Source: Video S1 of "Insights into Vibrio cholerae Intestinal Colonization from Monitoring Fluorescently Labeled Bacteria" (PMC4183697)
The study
The authors infect infant mice through the mouth with fluorescent Vibrio cholerae, the cholera bacterium, and use confocal and two-photon microscopy to find where it sits along the small intestine and its villi. They also test what bacterial and host factors do in this.

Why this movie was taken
It is part of the live imaging of infected tissue. A segment of the distal small intestine was removed from a suckling mouse (5-day-old CD-1 mice were inoculated) 24 h after inoculation with VcGreen, and imaged unopened in a heated chamber with saline/lubricant gel, to see the space between villi better. VcGreen is strain C6706 (El Tor O1) constitutively making GFPmut3. Single two-photon panel: green is VcGreen; white/yellow is autofluorescence of the intestinal villi. The caption gives one image every 2 s; the printed clock (hh:mm:ss) runs from 0 to 3 min 24 s. The file repeats frames, so rely on the clock. Scale bar 10 µm.

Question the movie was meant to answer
Where are the bacteria relative to the villi, in what form do they occur, and does their position change over a few minutes?

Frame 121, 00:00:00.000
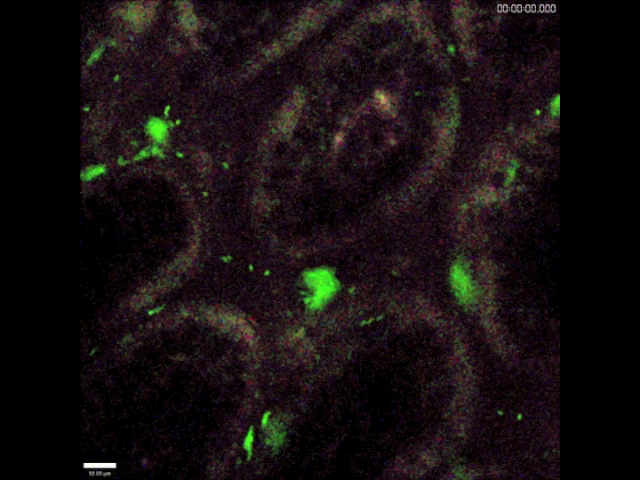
Vibrio cholerae has reached the distal small intestine 24 h after oral infection and occupies the spaces between villi, both as compact clusters and as scattered small units. The autofluorescent bands outline villi cut at various angles, with epithelium facing a narrow lumen that normally holds fluid and mucus. Enterocytes absorb nutrients across this surface, while mucus and gut movement hinder bacterial access. V. cholerae is essentially non-invasive: in other work it swims with a polar flagellum, can penetrate intestinal mucus although many cells are trapped there (PMC8088521), and forms microcolonies with the help of toxin-coregulated pili, while its secreted cholera toxin drives fluid loss.

Constitutive GFPmut3 reports where the bacteria are, not whether virulence genes are on. One dense cluster, about 13 by 10 µm, lies between several villi. An elongated one, about 15 by 7 µm, sits close beside the rim of the right-hand villus. A third, about 9 µm wide (the flank cluster), stands over the flank of the left-hand villus, with a few cells protruding on its lumen side and a row of bacteria between it and the epithelium. All could hold many bacteria and are probably microcolonies, though clonal growth and aggregation would look alike here. In the crevice between the two lower villi, two streaks too large for one cell lie beside a blurred patch, probably a cluster out of focus. Tiny spots elsewhere are probably single cells or pairs. The villus interiors contain few obvious bacteria, apart from a streak that overlaps the right-hand villus.

A single optical section cannot prove attachment, since mucus could also hold a cluster near the epithelium. The coming minutes will test which bacteria keep their position relative to the villi and which move.

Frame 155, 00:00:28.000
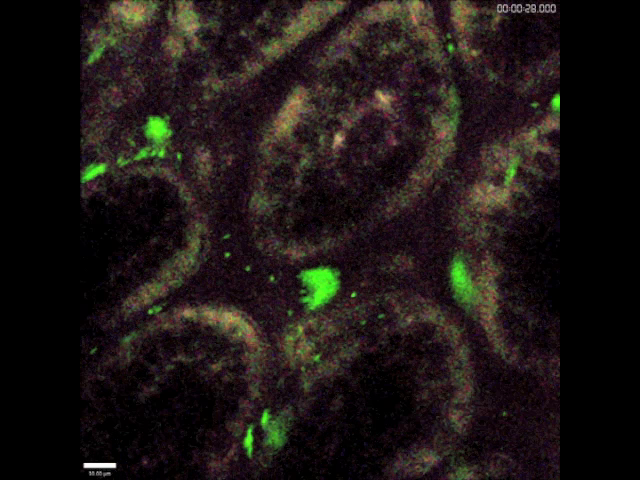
The larger V. cholerae clusters stay where they are for 28 s, while some small units between the villi change position. The central, elongated and flank clusters keep their places relative to the epithelium to within about 1 µm, which supports microcolonies held by the surface, mucus or cell-to-cell contacts, without showing which. A small unit about 4 µm from the central cluster keeps its place too, so not every isolated bacterium is free.

In the gap to one side of the central cluster, a row of small spots rearranges. One spot appears to shift about 7 µm between 8 and 20 s, then slows, though identities are uncertain. V. cholerae can average about 90 µm per second in buffer (PMC8478464), so this looks more like Brownian drift or hindered movement in mucus than free swimming; faster cells could be missed at this sampling.

The cells protruding from the flank cluster separate from it. At 20 s two spots lie about 3–4 µm beyond its edge, and by 24 s both are gone. A rod a few µm from the same cluster stays in view, so a focal shift of the whole field is not enough; these cells probably detached or moved out of the section. Epithelial autofluorescence rises by about half while the lumen hardly changes.

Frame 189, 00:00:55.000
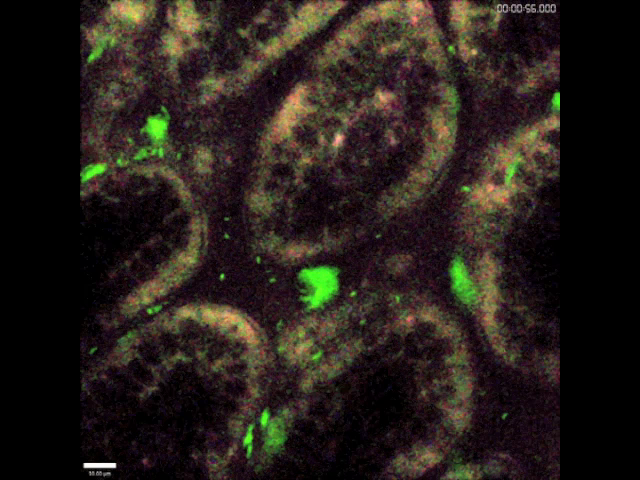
A single unit of V. cholerae reaches a villus and stops there, while the large clusters keep their places. In the gap beside the central cluster this unit, probably one cell or a pair, drifts about 4 µm toward the lower edge of the large central villus, mostly between 40 and 50 s. It then stays 2–3 µm from the autofluorescent rim through 56 s. Adhesion or trapping in surface mucus would explain the stop; six seconds is too short to tell.

Farther out in the same gap, two units travel in tandem, each about 5–6 µm in the same direction between 28 and 56 s, still about 6 µm apart at the end. A shared slow drift of fluid or mucus, near 0.2 µm per second, is likelier than independent swimming. Nearer the central cluster the neighbouring bacteria hardly move, so this drift does not sweep the whole gap.

Another small unit appears at about 36 s in the space beside the right-hand villus and moves roughly 5 µm toward the epithelium, mostly between 42 and 54 s. Diffusion, slow flow or hindered motility could explain this, and nearing the rim is not proof of binding. One cell shows at the lumen edge of the flank cluster at 54–56 s, probably a visitor to the cluster surface. The central cluster holds its outline, consistent with strong cohesion or confinement.

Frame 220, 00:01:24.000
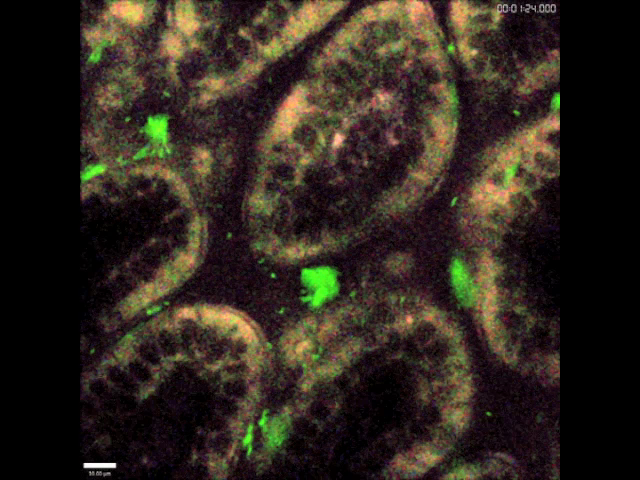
The big clusters remain anchored while the small units split into held and wandering ones. The unit that stopped by the lower edge of the large central villus stays within about 1 µm through 1:24, which now makes retention by adhesion or surface mucus likely. The isolated unit beside the central cluster also holds. In the open gap, one cell shifts only a µm or two from 1:06 to 1:24. Its stillness suggests mucus, because a loose cell in watery fluid would be expected to diffuse farther. A spot in that gap at 0:56 has no counterpart at 0:54 and is nearly gone at 0:58, as expected for a cell crossing the section.

The unit that approached the right-hand epithelium does not bind at its closest point. It dims, slides about 4–5 µm along the villus by 1:16, then lingers a few µm off the rim through 1:24, which fits loose trapping better than firm attachment. Another unit, in the wide lumen beyond the elongated cluster, drifts about 5 µm over the interval, well below free-swimming speed. A bright spot there at 1:06 is seen in that image only and could be a faster cell.

The flank cluster again shows no protruding cells at 1:18–1:22, and its lower edge becomes more broadly joined to the row of bacteria along the villus. Cells pivoting or moving between the two could do this; new attachment or growth is not shown.

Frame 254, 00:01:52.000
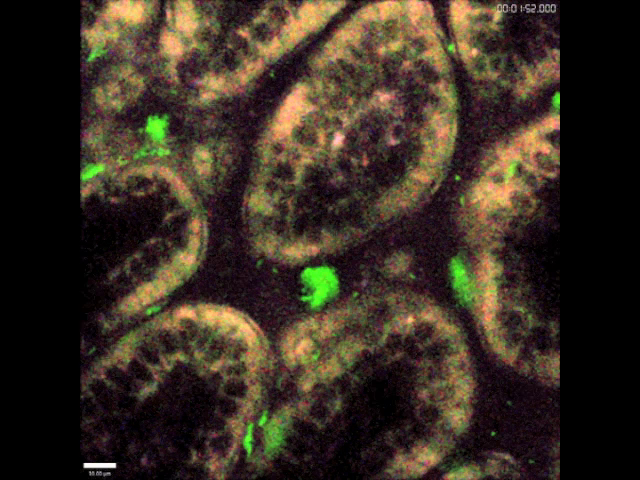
The large V. cholerae clusters still hold their places, and two small units are now held at one villus. Along the lower edge of the large central villus, the bacterium that stopped there earlier stays put, and a second, after moving slightly closer by 1:28, keeps its position beside it through 1:52. Adhesion or surface mucus would retain both; the unit beside the central cluster holds as well.

In the flank cluster, the connection to the row of bacteria on the villus strengthens near 1:28, weakens at 1:40, partly returns at 1:44 and is thin again at 1:52. This reversible change within seconds suggests cells moving or passing through the focal plane between cluster and row, not dispersal.

Away from surfaces, bacteria wander. One in the wide lumen beyond the elongated cluster ends about 6 µm farther along, moving mainly between 1:28 and 1:36, and a second appears near it by 1:36. The unit that lingered near the right-hand villus leaves its pause and moves about 8 µm along the channel, mostly after 1:36, while another appears nearer that villus at 1:44. The cell in the open gap fades almost in place and is no longer visible by 1:48; it may have sunk out of the section or bleached. Bacteria in the crevice between the two lower villi barely move, consistent with confinement or adhesion there.

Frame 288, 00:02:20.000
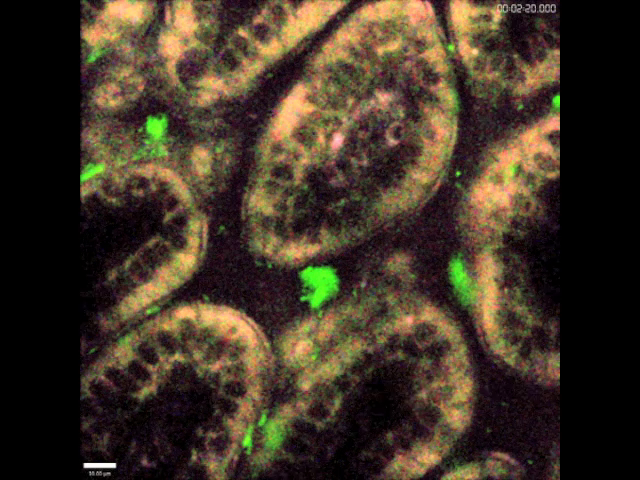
The large V. cholerae clusters stay fixed beside and between the villi, and one wandering bacterium slows in mid-channel. Between the large central villus and the right-hand one, two units, probably single cells or pairs, are present for most of the interval. Their spacing varies between roughly 4 and 8 µm, with identities uncertain near 2:04. From 2:06 the one nearer the central villus stays within about 1–2 µm. Free diffusion of a cell this size would be expected to carry it farther or out of the section, so mucus probably hinders it.

The two bacteria at the lower edge of the large central villus hold through about 2:12; one can still be followed to 2:20, so retention there lasts well over a minute. In the flank cluster, cells bridge toward the villus at 1:56–1:58, less at 2:04 and again by 2:18–2:20. The total signal in the bridge and row hardly changes, so cells are probably shifting locally or through the focal plane.

In the channel above, a unit appears by 2:00 and shifts back and forth by a few µm. The two units in the wide lumen have faded by 2:20 but remain faintly visible, and a spot there at 2:14 is seen in only one image. One unit appears beside the left villus after 2:14. Such turnover fits exchange with bacteria above and below this section.

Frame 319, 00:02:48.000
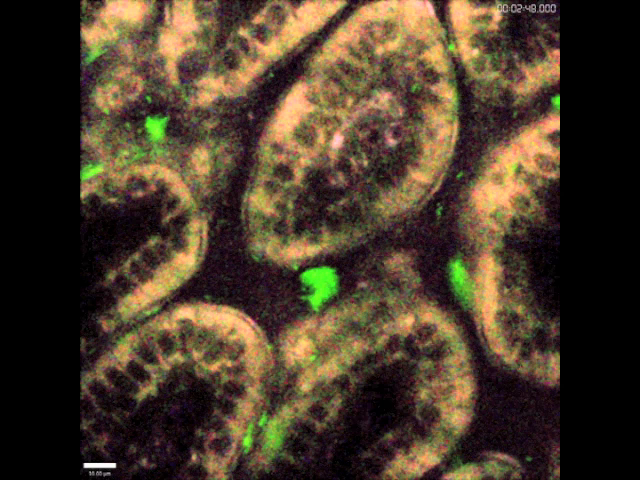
The main V. cholerae clusters remain held in place, while the row of bacteria under the flank cluster begins to break up. From about 2:34 this row is no longer continuous along the villus, although the cluster body keeps its place and short projections mark its lumen edge. Changes at the lumen edge and at the bridge do not alternate, so simple tilting of the cluster through focus is not a sufficient explanation. Cells may be leaving the row or dropping below the section, and the rising tissue autofluorescence makes those left harder to see.

The mid-channel bacterium between the large central villus and the right-hand one stays within about 1–2 µm throughout, which strengthens the case for trapping in mucus. Its partner nearer the right-hand villus dims from 2:22 and is last suggested at 2:40. A tiny pair beside the central villus is seen only at 2:48 and need not be either of them.

A small unit appears at 2:34 between the central cluster and the rim of the large central villus and stays there to 2:48, another isolated bacterium held near a surface. A unit in the wide lumen can be followed to 2:42, then is gone. Bacteria in both crevices, between the two lower villi and beside the left-hand villus, stay put, which strengthens the case for local confinement or adhesion.

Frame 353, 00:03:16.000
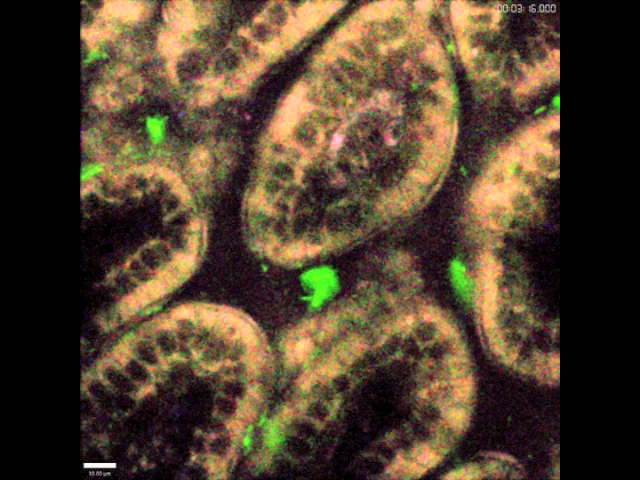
The V. cholerae population keeps its pattern: large clusters remain fixed by or between villi, while some single cells are held and others come and go. A rod about 4 µm long, probably a long cell or two end to end, appears by 3:00 along the upper epithelial edge of the right-hand villus, beside the bacteria already there. It stays roughly in line with the surface through 3:16, about 3 µm outside the brightest autofluorescence, so it could lie in mucus or at the brush border; 16 s is too short to call it stable attachment.

In the channel between this villus and the large central one, the tiny pair is gone by 2:50, and a spot near the central villus rim is seen only at 2:56. The mid-channel bacterium dims at 2:54–2:56 but is found at the same place in every image, moving less than about 2 µm. It has been held rather than replaced, which shows that bulk flow is weak here and favours hindrance by mucus.

The unit between the central cluster and the large central villus also stays within about 2 µm. Under the flank cluster, the row along the villus fades to scattered remnants by 3:12, from departure, a change of depth or masking by brighter tissue. Bacteria in the crevice between the lower villi and the clusters' basic outlines persist, so the cluster bodies show no sign of dispersing.

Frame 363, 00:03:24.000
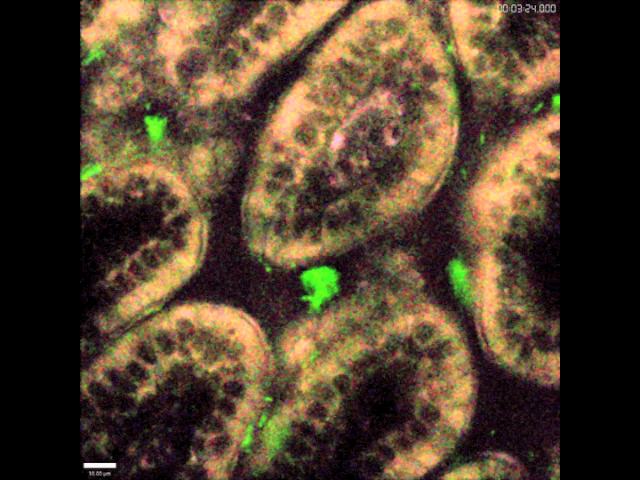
The V. cholerae population ends the recording much as it began, with large clusters fixed beside or between villi, but with fewer free bacteria in the open lumen around them. In the channel between the large central villus and the right-hand one, the nearly motionless unit keeps its place and dims slightly by 3:24, while a second, about 3 µm long and probably a single rod, appears some 12 µm farther up the channel after 3:20. Both are visible at once, so the first did not simply move there; the newcomer may have swum in or entered the plane from another depth.

The rod along the upper epithelial edge of the right-hand villus stays, shifting by only about 1 µm, which extends its retention to at least 24 s without distinguishing adhesion from mucus trapping. The unit between the central cluster and the large central villus also remains close to its place. In the crevice between the lower villi, the held bacteria persist and another becomes visible just above them; slight focal change may contribute. Over these minutes, position is stable for clusters and crevice bacteria, and also for several isolated bacteria near a villus or cluster and one in mid-channel, while most others in open lumen wander or turn over.

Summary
*V. cholerae* colonizes the distal small intestine here as a mixed population: held clusters, isolated bacteria held near surfaces, and a sparse, changing set of free small units between villi. Elsewhere, motility carries cells through mucus and toxin-coregulated pili support microcolonies; GFP reports neither process.

From 0:00 to 3:24, the central cluster, the elongated one near the right-hand villus and the core of the flank cluster keep their places to about 1 µm, without visible growth or dispersal. Cells protruding from the flank cluster separate at 0:20; its link to the row of bacteria on the villus fluctuates, and the row breaks up after 2:34. Streaks in both crevices persist to the end. One unit drifts to the large central villus at 0:40–0:50 and stays over a minute. Another beside the central cluster holds for about two minutes, and a third, in mid-channel, from 2:06 to 3:24. Free units drift at tenths of a µm per second, two of them in tandem (0:28–0:56). In the open spaces sampled, visible small units fall from about five or six per image in the first 30 s to one or two after 2:30; leaving the section, bleaching or slight focal change could each contribute.

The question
The movie answers this partly. Bacteria lie mainly in intervillous spaces, beside villus surfaces and in crevices. They occur as compact clusters roughly 9–15 µm across, probably microcolonies, and as small units, probably single cells, pairs or short groups. Large clusters and crevice bacteria hold position over minutes, as do some isolated bacteria near surfaces. Over about 20 s, held units spread at no more than about 0.04 µm²/s and wandering ones at roughly 0.1–0.3. In pig mucus, values above about 0.3 marked flagellar swimming, and most cells of another strain were trapped (PMC8088521), so hindered or passive movement fits best. Slow units are the easiest to follow, however: about a quarter of sightings have no partner within 4.5 µm in the next image, so fast swimmers may be missed. One optical section cannot separate attachment from mucus trapping, departure from depth change, or clonal growth from aggregation.

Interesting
First, the elongated cluster tilts relative to the right-hand epithelium: a dim gap separates its upper end from the rim at late times, while its lower end merges with it. Mucus or bacterial matrix might hold part of it without direct contact. Confidence is moderate for the geometry, low for the cause; mucus labelling, z-stacks and pilus or matrix mutants would test this.

Second, epithelial autofluorescence rises about fivefold while the lumen changes little and the same dark, probably nuclear, spaces stay in place, so focus or display scaling is an unlikely main cause. Rising endogenous fluorescence is a known marker of multiphoton photodamage (PMC4208781); NAD(P)H build-up as excised tissue loses oxygen is another possibility. Either could alter the bacteria's surroundings. Confidence is high for the rise, low for its cause; varying laser dose, with lifetime imaging and controlled oxygen, would discriminate.

Third, a bacterial streak overlaps villus tissue in the upper right-hand villus. It keeps its place to 3:24 and only loses contrast as the tissue brightens around it. Cells over a curved surface or in a fold are likelier than invasion. Confidence is high that the overlap persists, low about depth; z-stacks with labelled epithelial membranes would resolve it.

